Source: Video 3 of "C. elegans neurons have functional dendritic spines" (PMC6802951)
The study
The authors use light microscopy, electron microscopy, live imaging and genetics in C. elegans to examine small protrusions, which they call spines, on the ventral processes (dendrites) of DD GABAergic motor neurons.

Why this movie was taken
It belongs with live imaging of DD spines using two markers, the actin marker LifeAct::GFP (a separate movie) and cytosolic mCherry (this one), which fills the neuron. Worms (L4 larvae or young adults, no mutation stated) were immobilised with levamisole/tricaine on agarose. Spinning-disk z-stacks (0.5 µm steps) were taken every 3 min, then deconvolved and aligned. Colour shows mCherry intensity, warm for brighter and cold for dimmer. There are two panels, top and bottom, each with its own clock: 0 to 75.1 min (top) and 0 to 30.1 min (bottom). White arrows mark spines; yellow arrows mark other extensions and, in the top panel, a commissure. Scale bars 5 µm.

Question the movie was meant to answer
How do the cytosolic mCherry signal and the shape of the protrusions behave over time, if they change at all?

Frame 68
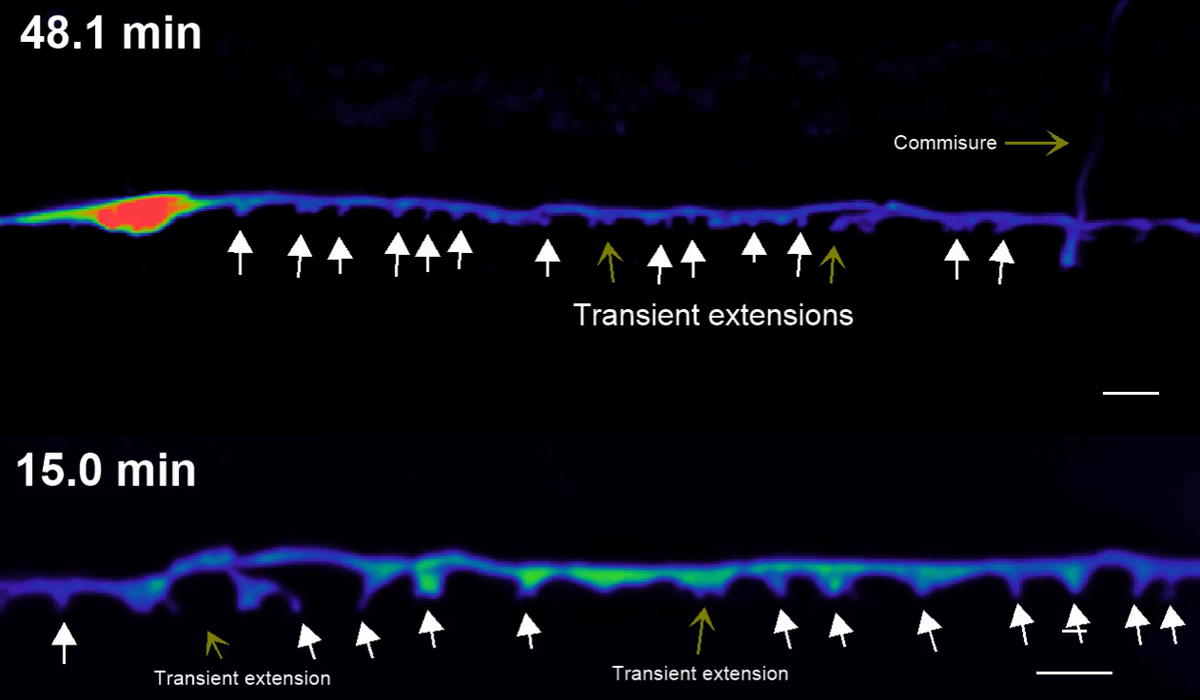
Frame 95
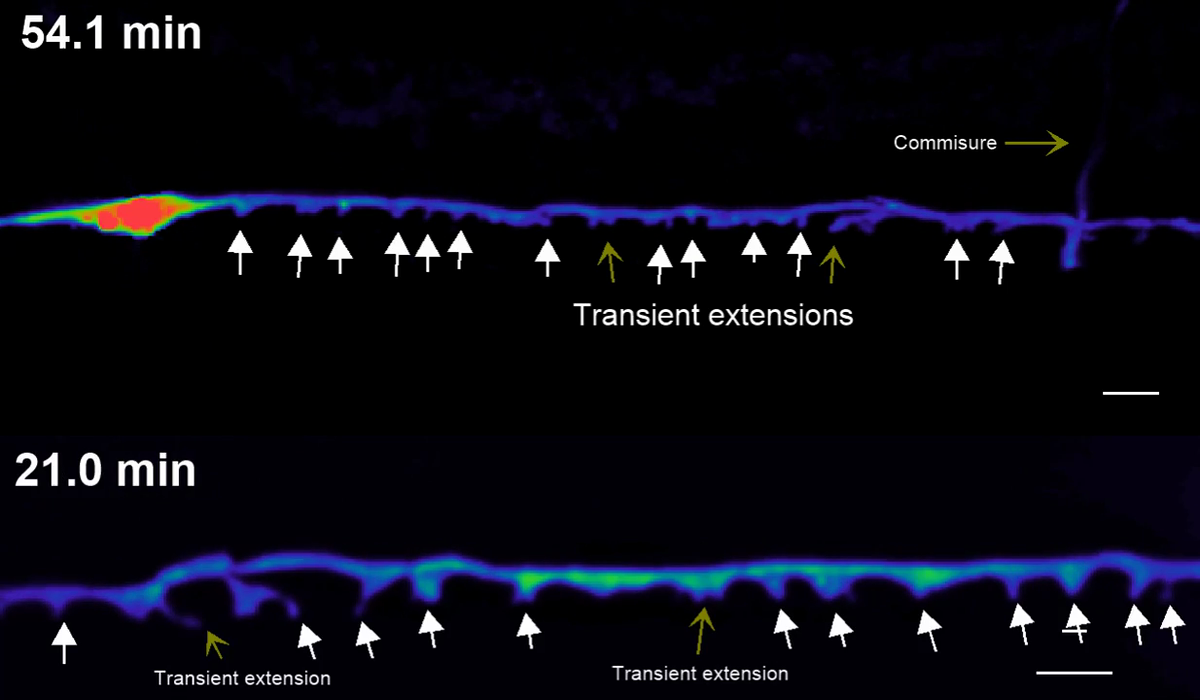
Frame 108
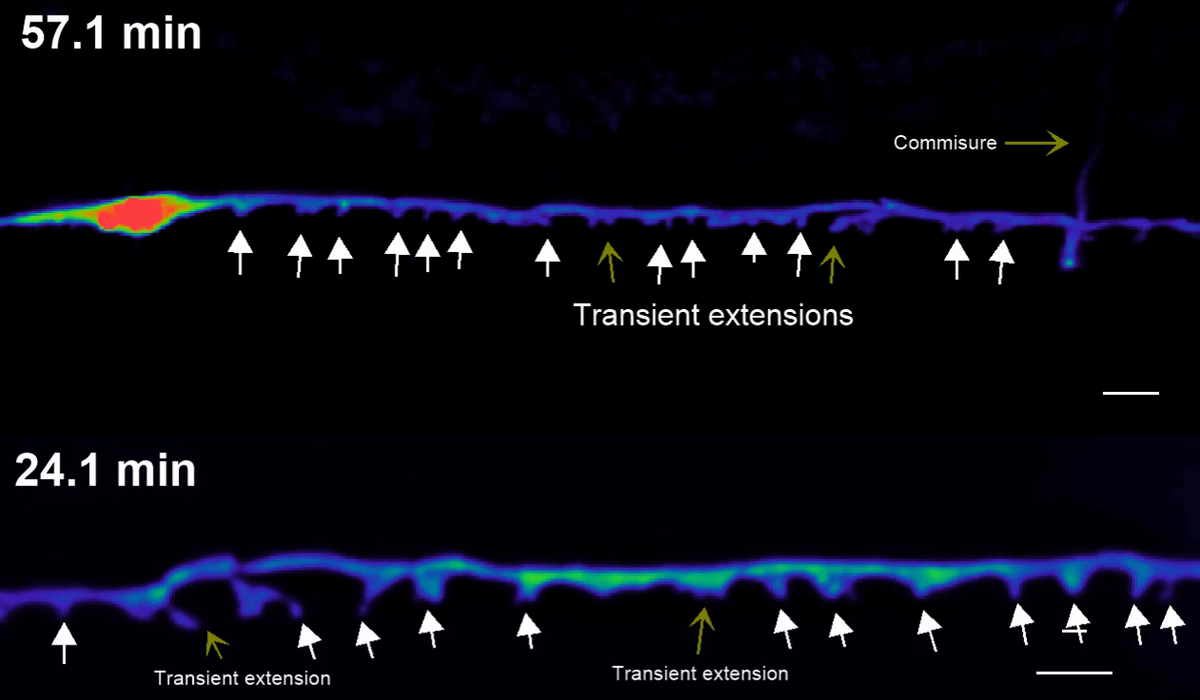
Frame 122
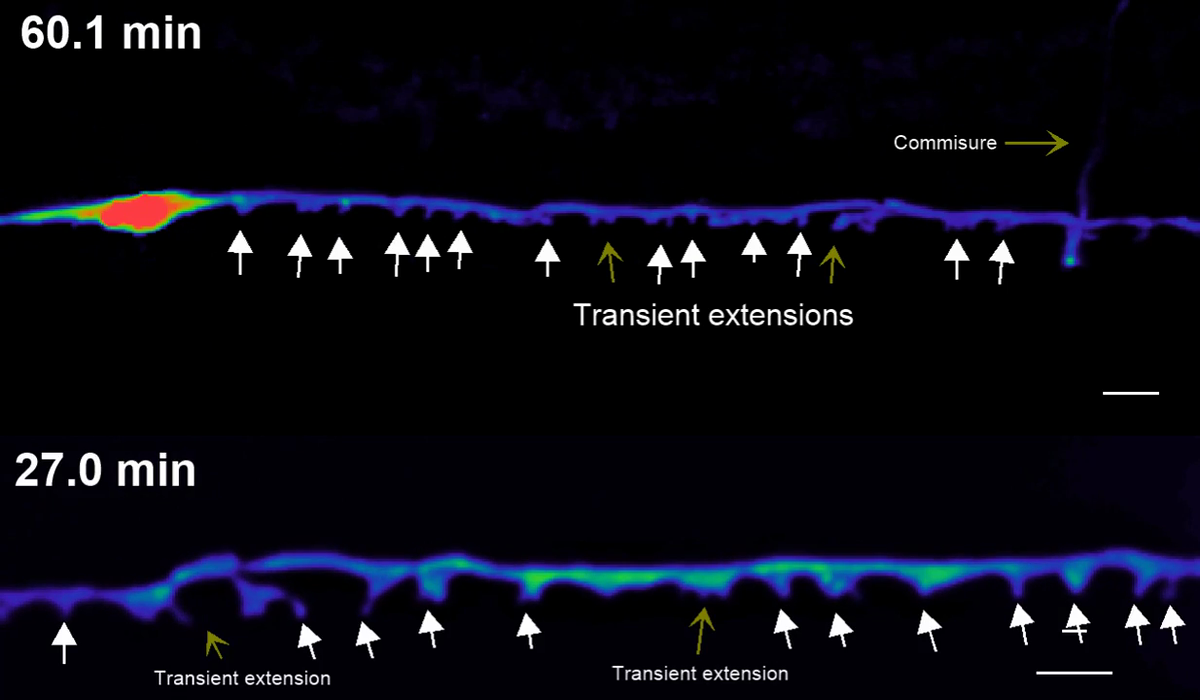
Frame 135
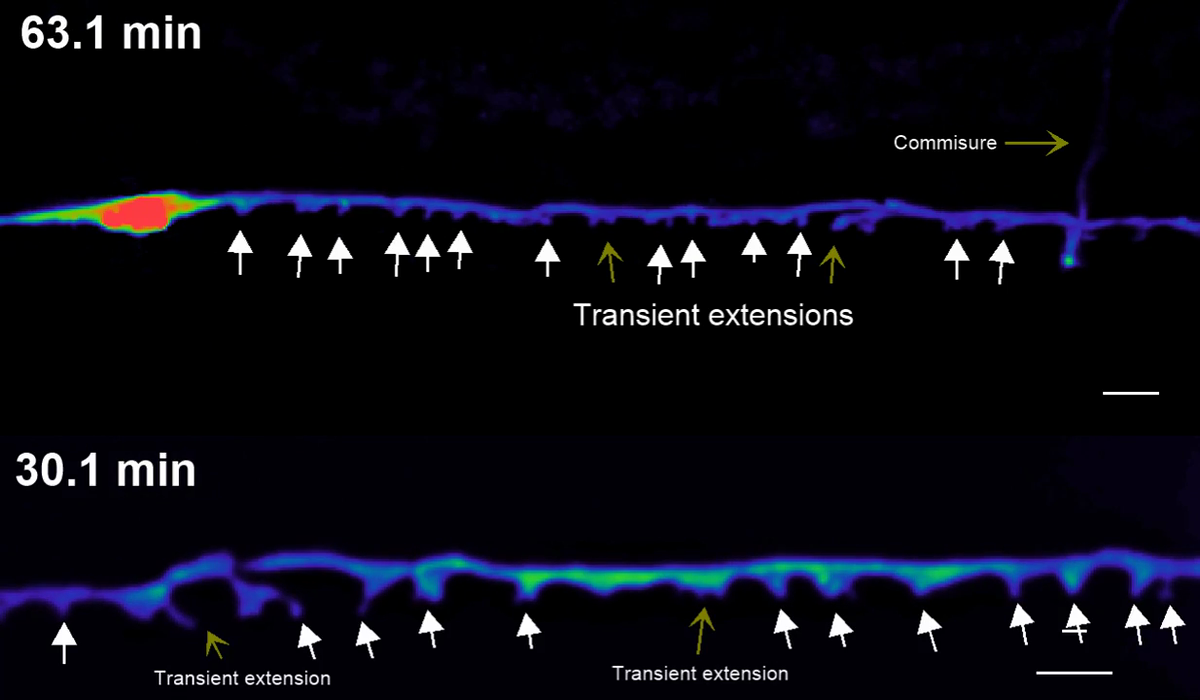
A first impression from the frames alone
The shaft progressively dims at one point and looks like a junction of two segments. Seen: from the first frame the segment on the bend side ends bluntly here, and the next segment starts slightly offset, beside the stem of the curved process. The link between them dims slightly at 24 and 27 min and by about half on the display scale at 30 min, while the stem stays joined to the bend-side segment. Inference: the dendrite may be thinning locally, as in early beading or pinching, or this may be where two processes overlap and slide apart. Established knowledge: neighbouring DD neurons occupy adjacent stretches of the ventral cord, so a boundary between two cells is possible if the marker labels all DDs. If so, the extension and the spines beyond the junction may belong to different cells. The lower record ends before the outcome is known.

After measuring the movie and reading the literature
A nerve branch nearly disconnects at one spot
In one of two filmed worm nerve processes, a bridge that stayed constant for 18 minutes fades until only a faint link remains at 30 minutes, just as that stretch shifts sideways by about half a micrometre; whether it truly thins is untested.

The tests that would settle this (depth continuity, a membrane marker, single-cell labelling) cannot be run on a processed movie. What follows is one event, in one of two neurons.

The lower dendrite has a weak point beside the stem of a curved process. From the first time point the left segment ends bluntly there, and the right segment begins slightly offset at lower brightness. Does the link change?

It does. The panel contains 11 stacks and is frozen after 30.1 min. The weakest point of the path joining the segments holds at display index 67-68 for seven stacks, then reads 65, 56, 51 and 26; raw colours follow the same course. Of 45 windows along this shaft, only the two adjoining ones at this site lose more than 30%, and eight others that began equally dim did not. The upper neuron has no such site over 75 minutes. Bleaching or rescaling cannot explain one failing place. The curved process remains joined to the left segment, and a faint link to the right persists, so a break is not shown.

The cause is untested. The first 1-2 µm of the right segment fades and narrows, whereas the left end keeps its position and width. That suits a narrow cable thinning, or a tapered tip drawing back. Yet the left end also dims by a quarter, starting before the link does, so the loss is not purely one-sided. Half of the final fall rests on the last stack. Sliding apart within the image plane is not supported: sideways displacement is graded across the site, and nearby features do not separate.

The dimming begins when the left part of the process shifts about half a micrometre, when the nearby extension also appears. That shift may be a mechanical trigger, or it may have turned the link in depth. Stable sharpness argues against simple defocus; only the raw stack can tell.

The two-cell idea is plausible, because the flp-13 marker is described as labelling all DD neurons, whose dendrites meet with minimal overlap. Brightness shows no step and the flanks change alike, which fits one cell or two equally bright ones.

The source paper describes transient extensions and stable spines, and its mCherry traces come from spines; I found no mention of this shaft site. Minute-scale caliber change is known in zebrafish axons. What is left as new is a single candidate case in a worm motor neuron.

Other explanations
(1) Boundary between two DD neurons with one tip withdrawing (about 25%). For: the marker is flp-13::mCherry, described elsewhere as DD-wide, and DD dendrites tile with minimal overlap; blunt offset end from 0 min. Against: no overlap brightening; no brightness step (flanks 111 and 106 at 0 min); flanks change alike (0.93 and 0.90), although two equally bright cells would look the same. Cell identity untested.
(2) Two processes sliding apart (under 5%). In-plane test came out against: lateral shift is graded across the site (9.1, 8.4, 7.3 px at x=225, 245, 265 at 24 min); the blunt left end stays at x 225-233 and the curved body at 250-255. Sliding in depth is open.
(3) Tilt, depth or deconvolution artefact (about 30%). For: onset coincides with the shift; the left end and curved body also dim somewhat; 0.5 µm steps, deconvolution, projection of this movie not stated. Against: panel sharpness is stable, nearby shaft stays at 85-93, and tilt of an intact cable would normally brighten a projection.
(4) Bleaching or display change: excluded as the main cause; the rest of the shaft is stable.
(5) Degenerative beading: not supported; no general beading or fragmentation seen.

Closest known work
Nearest: PMC12114523 (opened, passages): axon caliber and varicosities change over minutes in zebrafish touch neurons, partly from neighbouring cell shape. Same kind of event; differs in organism and neuron, and measures caliber with a membrane label. Left as new: only one such candidate event in a C. elegans DD process.
PMC9665852 (opened, passages): DD axons and dendrites tile with minimal overlap and gap junctions at borders; flp-13 labels all DDs. Differs: no live change at a dendritic border in the passages read.
PMC5298879 (not opened; abstract opening only): mechanical stress deforms C. elegans sensory axons lacking spectrin and tau; no mutation is stated here.
PMC6802951: the source, opened.

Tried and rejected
Column sums mixed the stem with the shaft, so I used path and bottleneck measures. A first upper-panel control used the wrong crop and gave empty values; redone in a check. Two upper-panel views missed the shaft. The curved-tip peak picked up a white arrow (233) and was discarded. My earlier reading of a purely one-sided loss was withdrawn after a check. Searches for anaesthetic-induced neurite beading and for breaks in wild-type GABA neurons found no match.

